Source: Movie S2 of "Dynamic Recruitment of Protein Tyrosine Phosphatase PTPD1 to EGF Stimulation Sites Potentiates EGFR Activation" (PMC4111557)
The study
The authors use live-cell fluorescence microscopy in human breast cancer-derived cells to follow where the protein tyrosine phosphatase PTPD1 is inside the cell, and to ask how it relates to the epidermal growth factor receptor (EGFR) and its signalling.

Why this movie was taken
It follows PTPD1, EGFR and the ligand EGF at the same time in one living cell. It is a zoom of one region, at the cell periphery, of the cell filmed in Movie S1. The cells are MCF7 stably expressing EGFR-GFP (MCF7-EG), transfected with PTPD1-mCherry and starved of serum. Fluorescent EGF (EGF-Alexa647, 500 ng/ml) is added to the chamber; filming covers before and during stimulation, but the exact time of addition is not given. Single merged panel: green should be EGFR-GFP, red PTPD1-mCherry and blue EGF-A647 (colours inferred from the channels named in the paper). One confocal section every 30 s; the printed clock runs from 0.0 to 15.5 min. No scale is given.

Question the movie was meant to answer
Where are PTPD1, EGFR and EGF relative to one another in this region, and does that change over time with EGF stimulation?

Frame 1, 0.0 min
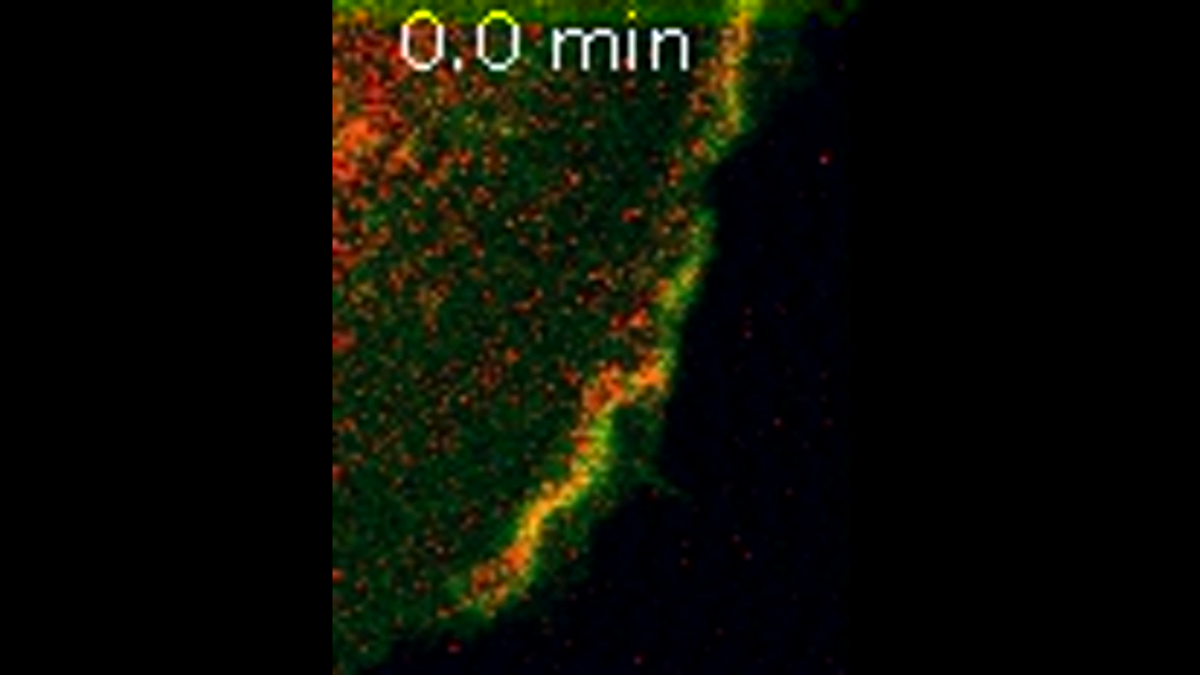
The living system here is the edge of an MCF7 breast cancer cell, where EGFR sits in the plasma membrane and waits for ligand. EGF binding normally drives receptor dimerisation and tyrosine phosphorylation, then endocytosis, while phosphatases set how strong and how long the signal is. PTPD1 is a cytosolic phosphatase whose N-terminal FERM domain binds phosphoinositides, and other work links it to actin, Src, FAK and EGFR (PMC10901363). The experiment asks whether PTPD1 stays with the receptor, or moves with it, once EGF binds.

At present the cell appears to be resting: no EGF-A647 is evident on the membrane or inside, as expected before addition in serum-starved cells. EGFR-GFP is concentrated in a bright band along the border, but beside its lower stretch a fainter EGFR-bearing lamella with a short spike reaches farther out, so the band there is probably a membrane fold or ruffle just behind the true edge. PTPD1-mCherry is already dense in this band, almost five times above the adjacent cytoplasm along the lower stretch, so PTPD1 gathers at ruffled membrane without evident ligand. This overlap shows proximity, not binding. The rest of PTPD1 is scattered through the cytoplasm and concentrated deeper in the cell, possibly on endomembranes, though the finest specks may be detector noise.

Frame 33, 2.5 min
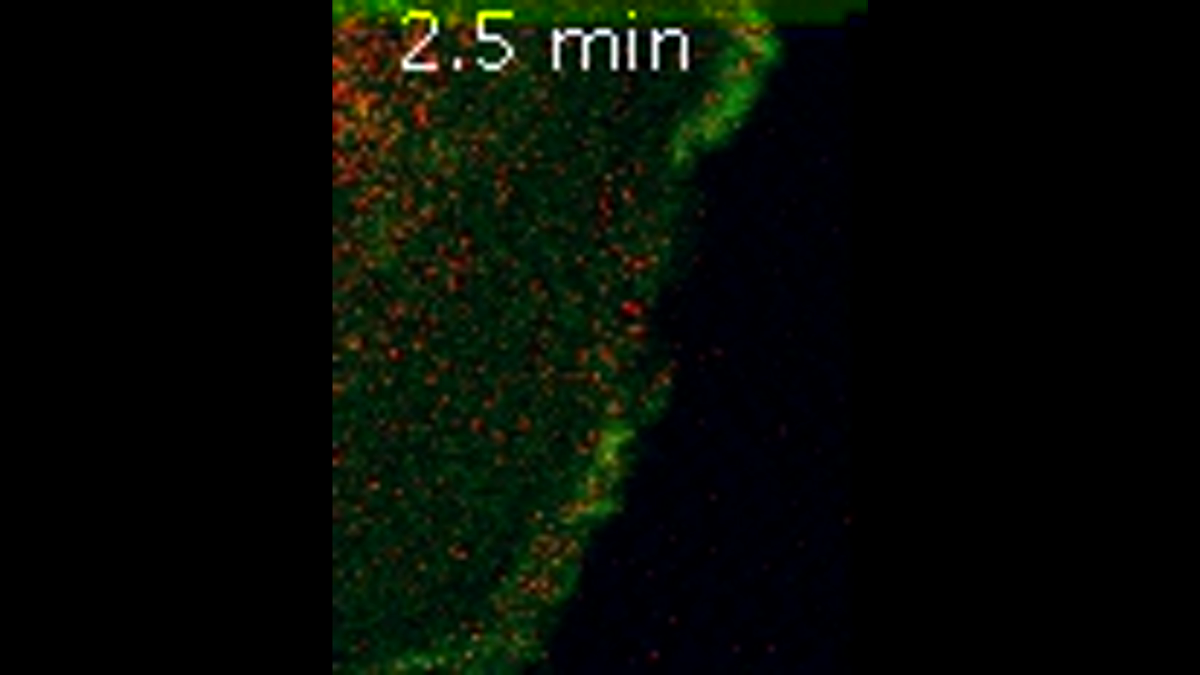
The cell is remodelling its edge by ruffling, and this redistributes both EGFR and PTPD1 with no EGF-A647 evident on the membrane. The bright band they share shifts inward and separates from a fainter EGFR-bearing margin within 0.5 min. By 1.0 min it shrinks to an isolated patch rich in both proteins, and by 1.5 min it is gone.

The inward drift and fading fit a ruffle carried rearward by actin flow, then flattening or leaving the confocal plane. Endocytosis of the whole band is less likely, since no matching cluster of vesicles appears.

The flatter border left behind holds less PTPD1 for its EGFR: the ratio falls about threefold by 1.5 min, only part of which matches a general dimming of PTPD1. By 2.5 min EGFR occupies new stretches of the border and PTPD1 lines them again, thinly but above the cytoplasm, at about half its starting ratio. PTPD1 enrichment therefore seems to follow transient membrane structures rather than receptor alone, perhaps through FERM-linked cortical actin, although stacked membrane in a fold would brighten both signals. A separate PTPD1 focus, poor in EGFR, is already visible at the mid-edge at 0.5 and 1.0 min.

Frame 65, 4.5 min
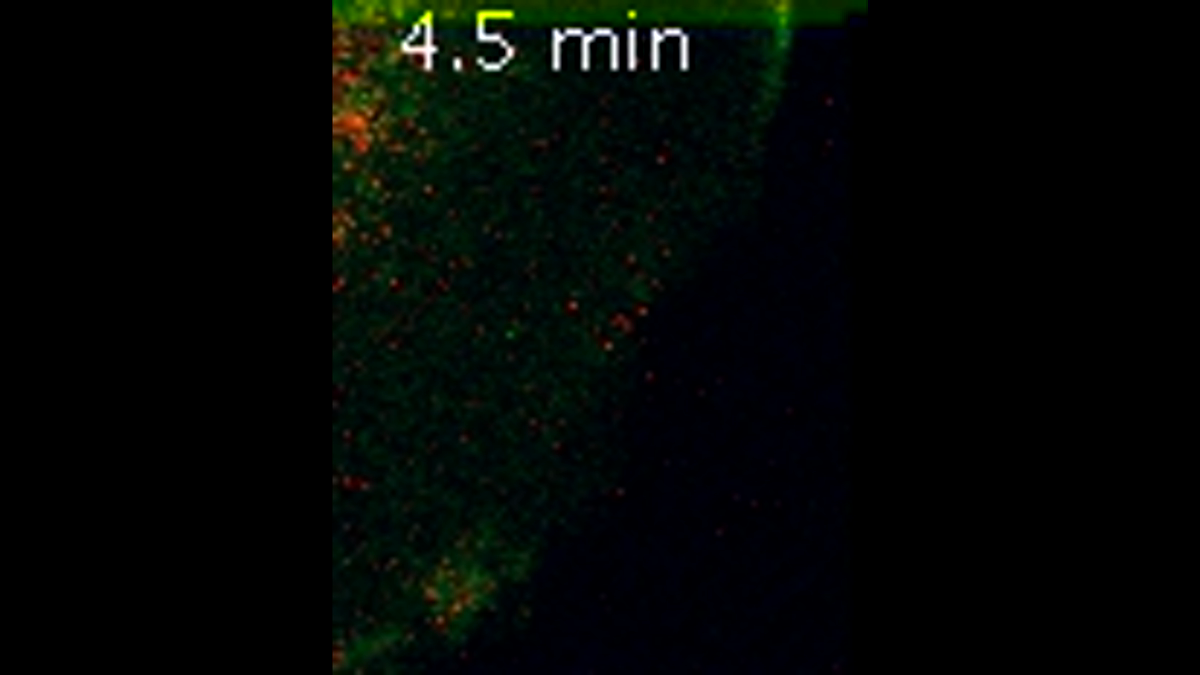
The cell keeps reshaping its border and gathers PTPD1 in small peripheral domains, still with no EGF-A647 evident. The PTPD1 focus at the mid-edge stays in place and roughly doubles in brightness from 2.5 to 3.5 min without matching EGFR enrichment. Part of this is a general brightening of PTPD1, but the lack of matching receptor supports the idea that PTPD1 can concentrate there independently of EGFR density, perhaps on cortical actin. Near the lower corner, PTPD1 and EGFR share a patch that becomes compact by 4.0 min, then weakens and loosens by 4.5 min, resembling the earlier transient ruffle.

Between 3.5 and 4.0 min, both proteins dim abruptly across the cytoplasm and most of the border. EGFR dims at the same moment in the other cells of the wider field (Movie S1), including one with almost no PTPD1-mCherry, so this is a shift of the focal plane, possibly from handling the chamber, rather than endocytosis or degradation.

By 4.5 min, EGFR marks a thin, smoother upper border with little PTPD1. The margin there lies farther out, consistent with lamellar spreading, though the altered plane makes this uncertain.

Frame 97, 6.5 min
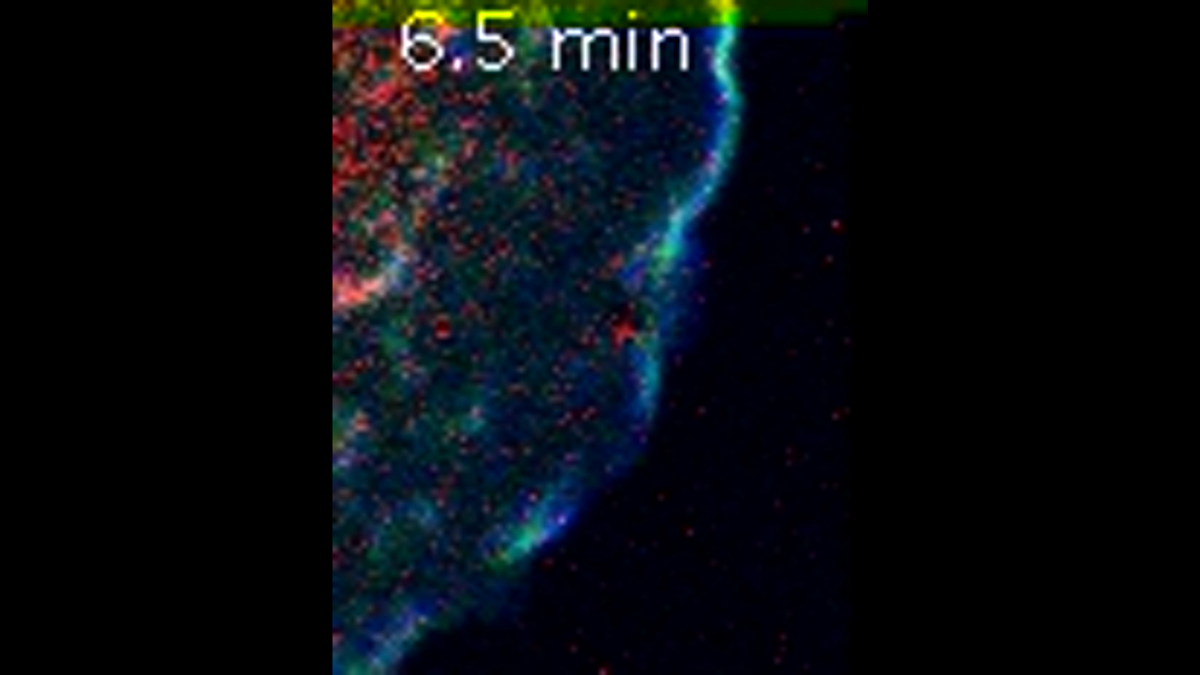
EGF has now reached the cell and is binding its receptor. EGF-A647 rises in the surrounding medium and along the border together between 5.5 and 6.0 min, so ligand arrived in that gap, and by 6.5 min it is brighter where EGFR forms a thin, bright line. Binding at the surface explains this overlap. Receptor activation probably begins here, but phosphorylation is not reported. EGF signal over the cell body may come from its upper and lower membranes, so it need not be internalised.

PTPD1 is at the level of the cytoplasm along the upper margin at 5.0 min, yet by 5.5 min it has gathered there about fourfold, before any ligand is detectable. It stays as a thin line, still about four times above the adjacent cytoplasm at 6.5 min, while EGF loads onto the same membrane. The first minute of binding thus neither adds much PTPD1 nor drives it away. Meanwhile, the mid-edge PTPD1 focus persists with little EGFR or EGF, favouring a local cortical anchor.

Deeper in the cell, PTPD1, EGFR and EGF share an elongated structure, more probably a dorsal fold than an endosome so soon after binding. The upper margin retracts slightly while the mid-edge advances, continuing the earlier ruffling.

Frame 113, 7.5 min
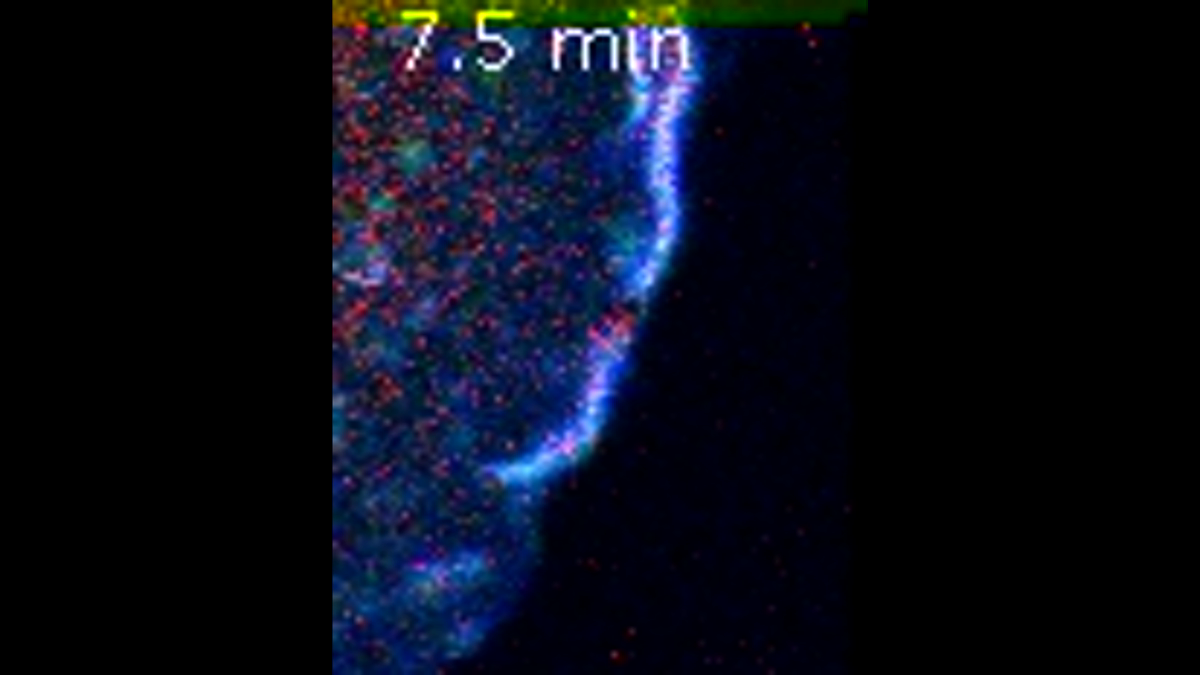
EGF keeps loading onto surface EGFR, and PTPD1 surges at the same membrane. At 7.0 min PTPD1 is still a thin, weak line along the border, although already about three to four times above the adjacent cytoplasm. By 7.5 min it has risen about threefold more on the upper margin and nearly twofold on the lower curve, while EGFR there rises only about 1.5-fold or less. The surge follows the first visible binding by about 1.5 min, and since it outpaces the receptor, stacked membrane alone does not explain it. Activated EGFR may recruit more PTPD1, directly or through Src, actin or membrane lipids. Yet PTPD1 was as rich, relative to EGFR, in the ruffle seen before any EGF, so the timing suggests but does not prove a response to ligand.

The bright upper line moves inward and gains a second inner strand, as a rising fold would. The mid-edge PTPD1 focus stays nearly still as the border shifts around it, and sits in a gap with little EGFR or EGF. It may be substrate-anchored: other work reports PTPD1 in a complex with actin, Src and focal adhesion kinase at adhesions (PMC10901363). The deeper shared structure compacts, then largely fades, favouring a transient fold. Below, a faint lamella spreads beyond the bright band.

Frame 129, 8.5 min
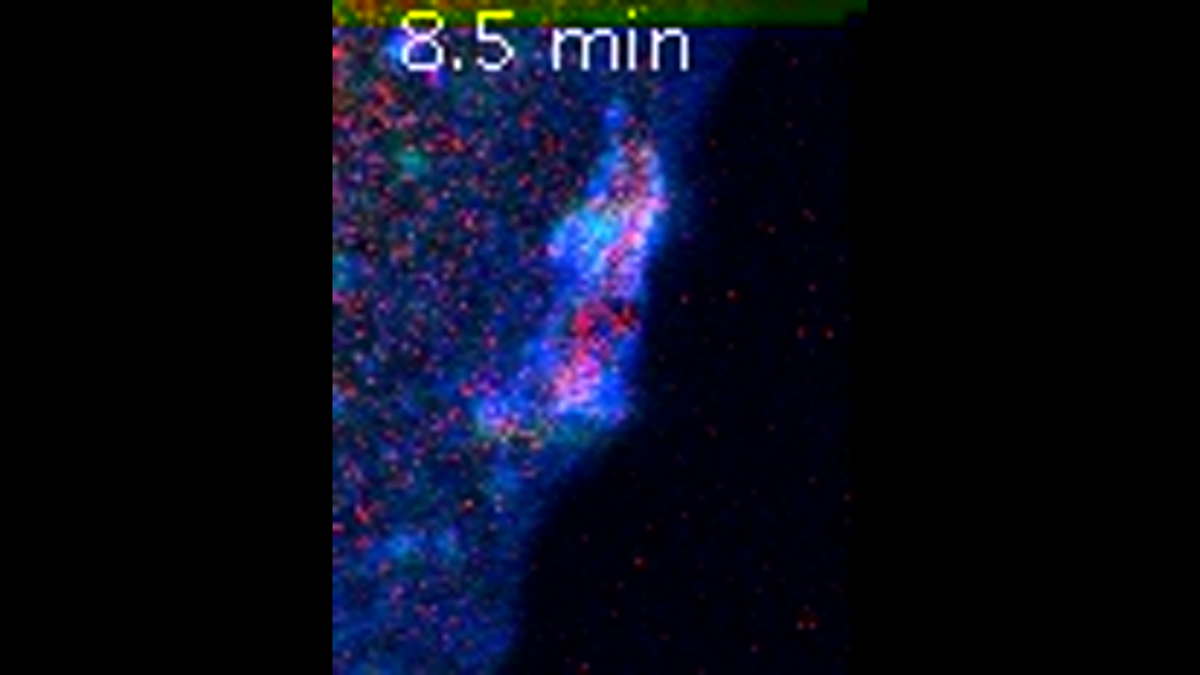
The ligand-bound edge is now buckling into a broad ruffle, and PTPD1 collects within it. At 8.0 min a flap rich in EGF and EGFR opens inward from the upper border while PTPD1 stays concentrated along the outer strand, so the strand becomes richer in PTPD1 relative to EGFR; by 8.5 min the narrow rim has become a wide, folded band. In other cells, activated EGFR drives such ruffling through Rac and actin (PMC11507850), but this cell ruffled before ligand too.

Stacked membrane may brighten all three signals, yet their mixture differs: PTPD1 favours the outer strand and lower patch, whereas part of the inner flap carries EGFR and EGF with much less PTPD1. Local recruitment, perhaps through cortical actin, therefore probably adds to folding. The mid-edge PTPD1 focus persists in place beside the band, still poor in EGFR, supporting an anchor.

A faint EGF-bearing lamella extends beyond the upper band, so the bright line's inward movement is a fold travelling over the cell rather than retraction of the whole edge. In the cell body, small dots bearing EGFR and EGF now carry little PTPD1. They may be early endosomes or small surface folds, so endocytosis is not yet clear.

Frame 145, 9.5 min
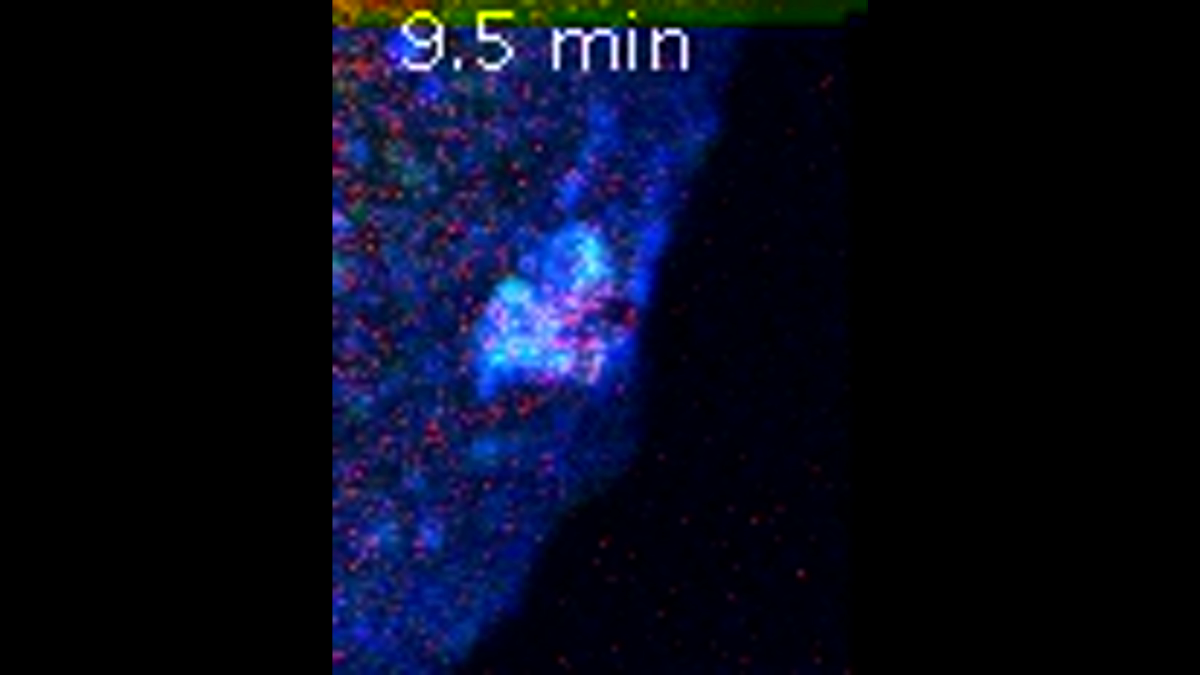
The cell is drawing its ligand-bound ruffle inward and compacting it, and PTPD1 and most of the EGFR concentrate in this structure rather than along the EGF-bound edge. By 9.0 min the long band has shortened into a loop with a dimmer centre, and by 9.5 min it is a compact, lobed mass behind a thin EGF-bearing rim. That rim has lost most of its EGFR as well as its PTPD1, so it does not by itself show that PTPD1 ignores occupied receptor.

The mass is more telling. PTPD1 there averages over three times its level in the cytoplasm, but it does not copy the receptor: the brightest EGFR and EGF lobes are poorer in PTPD1, which mixes with them in the middle and lies around the nearly stationary mid-edge gap. PTPD1 specks also line the ruffle's lower base, perhaps on cortical actin.

The loop could be a closing dorsal ruffle; in other growth-factor-treated cells, circular dorsal ruffles internalise EGFR (PMC11507850). Uptake is not established here. Through the cell body, dots bearing EGF and EGFR become more conspicuous, with little PTPD1, as gathering endosomes would. Meanwhile, a thin lamella advances below the ruffle, while the margin farther down hardly moves.

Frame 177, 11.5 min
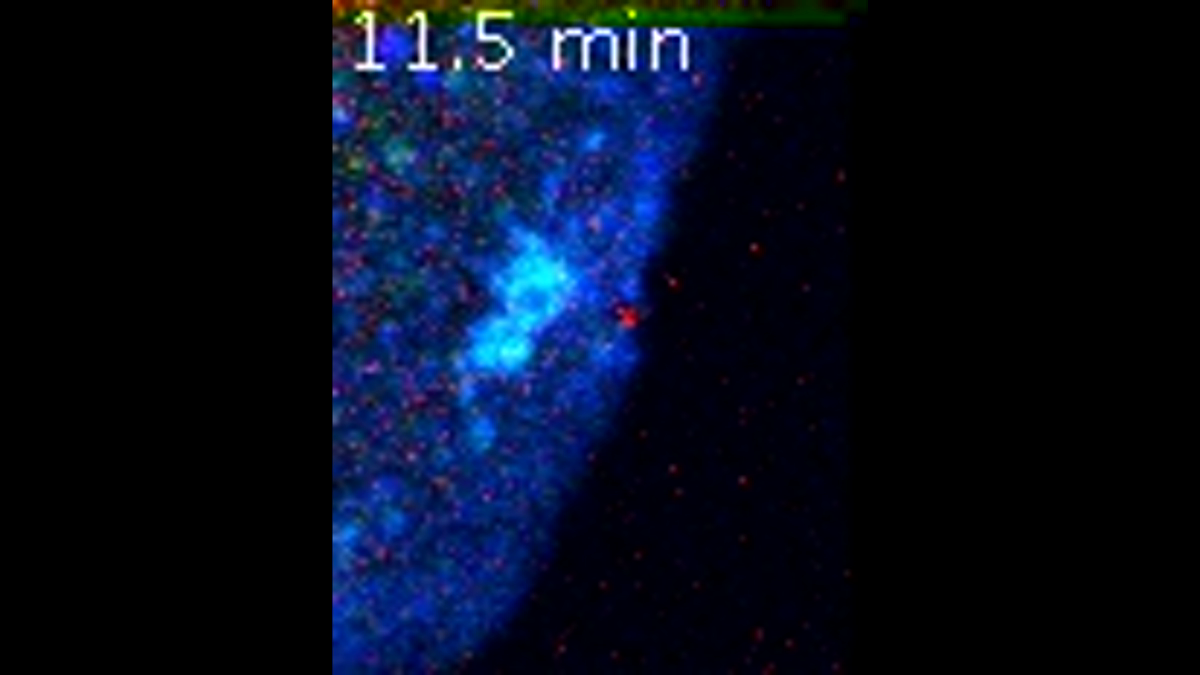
PTPD1 now separates from EGF-bound EGFR. Its excess in the ruffle-derived mass drops by about two thirds between 9.5 and 10.0 min, leaving a remnant on the upper, outer side, and by 10.5 min it is close to the cytoplasmic level, while EGFR and EGF remain concentrated together there. PTPD1 in the wider field stays steady, so bleaching or focus does not explain the loss. Stacked membrane alone therefore cannot explain PTPD1's earlier enrichment; it was probably recruited transiently, perhaps with ruffle actin that then disassembled or a short-lived lipid.

The receptor-ligand mass then narrows, shrinks by about a third in area, draws inward and becomes two linked lobes by 11.5 min, with small EGFR- and EGF-bearing patches trailing beneath. This could be a collapsed dorsal ruffle being internalised or endosomes gathering, but a single section cannot show whether it is still open to the surface. Dots bearing EGF and EGFR throughout the cell body likewise show no visible PTPD1 enrichment.

The PTPD1 focus varies in brightness but stays nearly fixed at the margin with little EGFR or EGF, still suggesting a local anchor, possibly an adhesion. The cell meanwhile smooths its edge, drawing in the bulge below this focus while the lower lamella protrudes unevenly.

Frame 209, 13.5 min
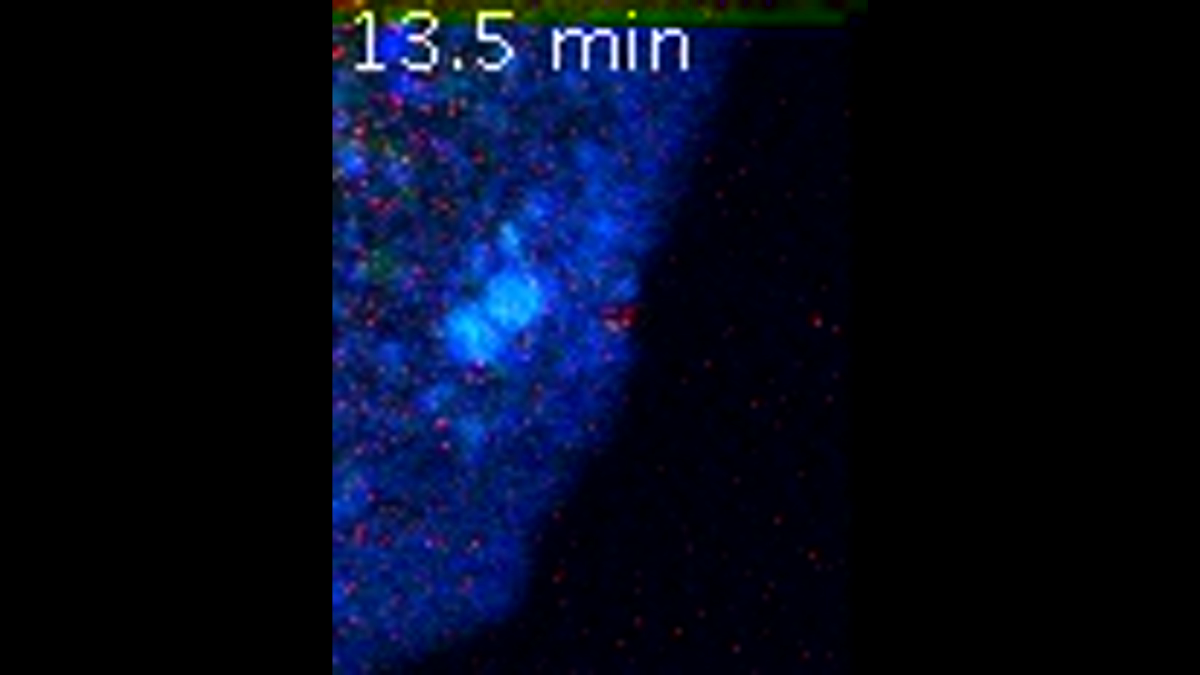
The cell is rounding the ligand-bound receptor mass into vacuole-like bodies that shift slightly inward, and PTPD1 does not go with them, staying at about the cytoplasmic level. The upper lobe's centre is already dimmer at 11.5 min and becomes a clear EGFR- and EGF-lined ring by 12.0 min, as a ligand-coated membrane around fluid would look. The lobes crowd together at 12.5 to 13.0 min, then resolve as two rounded bodies at 13.5 min. This fits macropinocytic uptake of the collapsed ruffle, though a cup still open to the surface would look similar.

EGFR signal in these bodies falls relative to EGF by about a fifth by 13.5 min. The same fall occurs across the other cells of the wider field (Movie S1), including one with almost no PTPD1-mCherry, so it is a focal or detection change rather than receptor leaving these bodies or being degraded.

The PTPD1 focus stays at the margin, changing shape but still poor in EGFR, so its anchor seems independent of receptor trafficking. The margin is otherwise nearly still, and the lower lamella keeps its blunt corner.

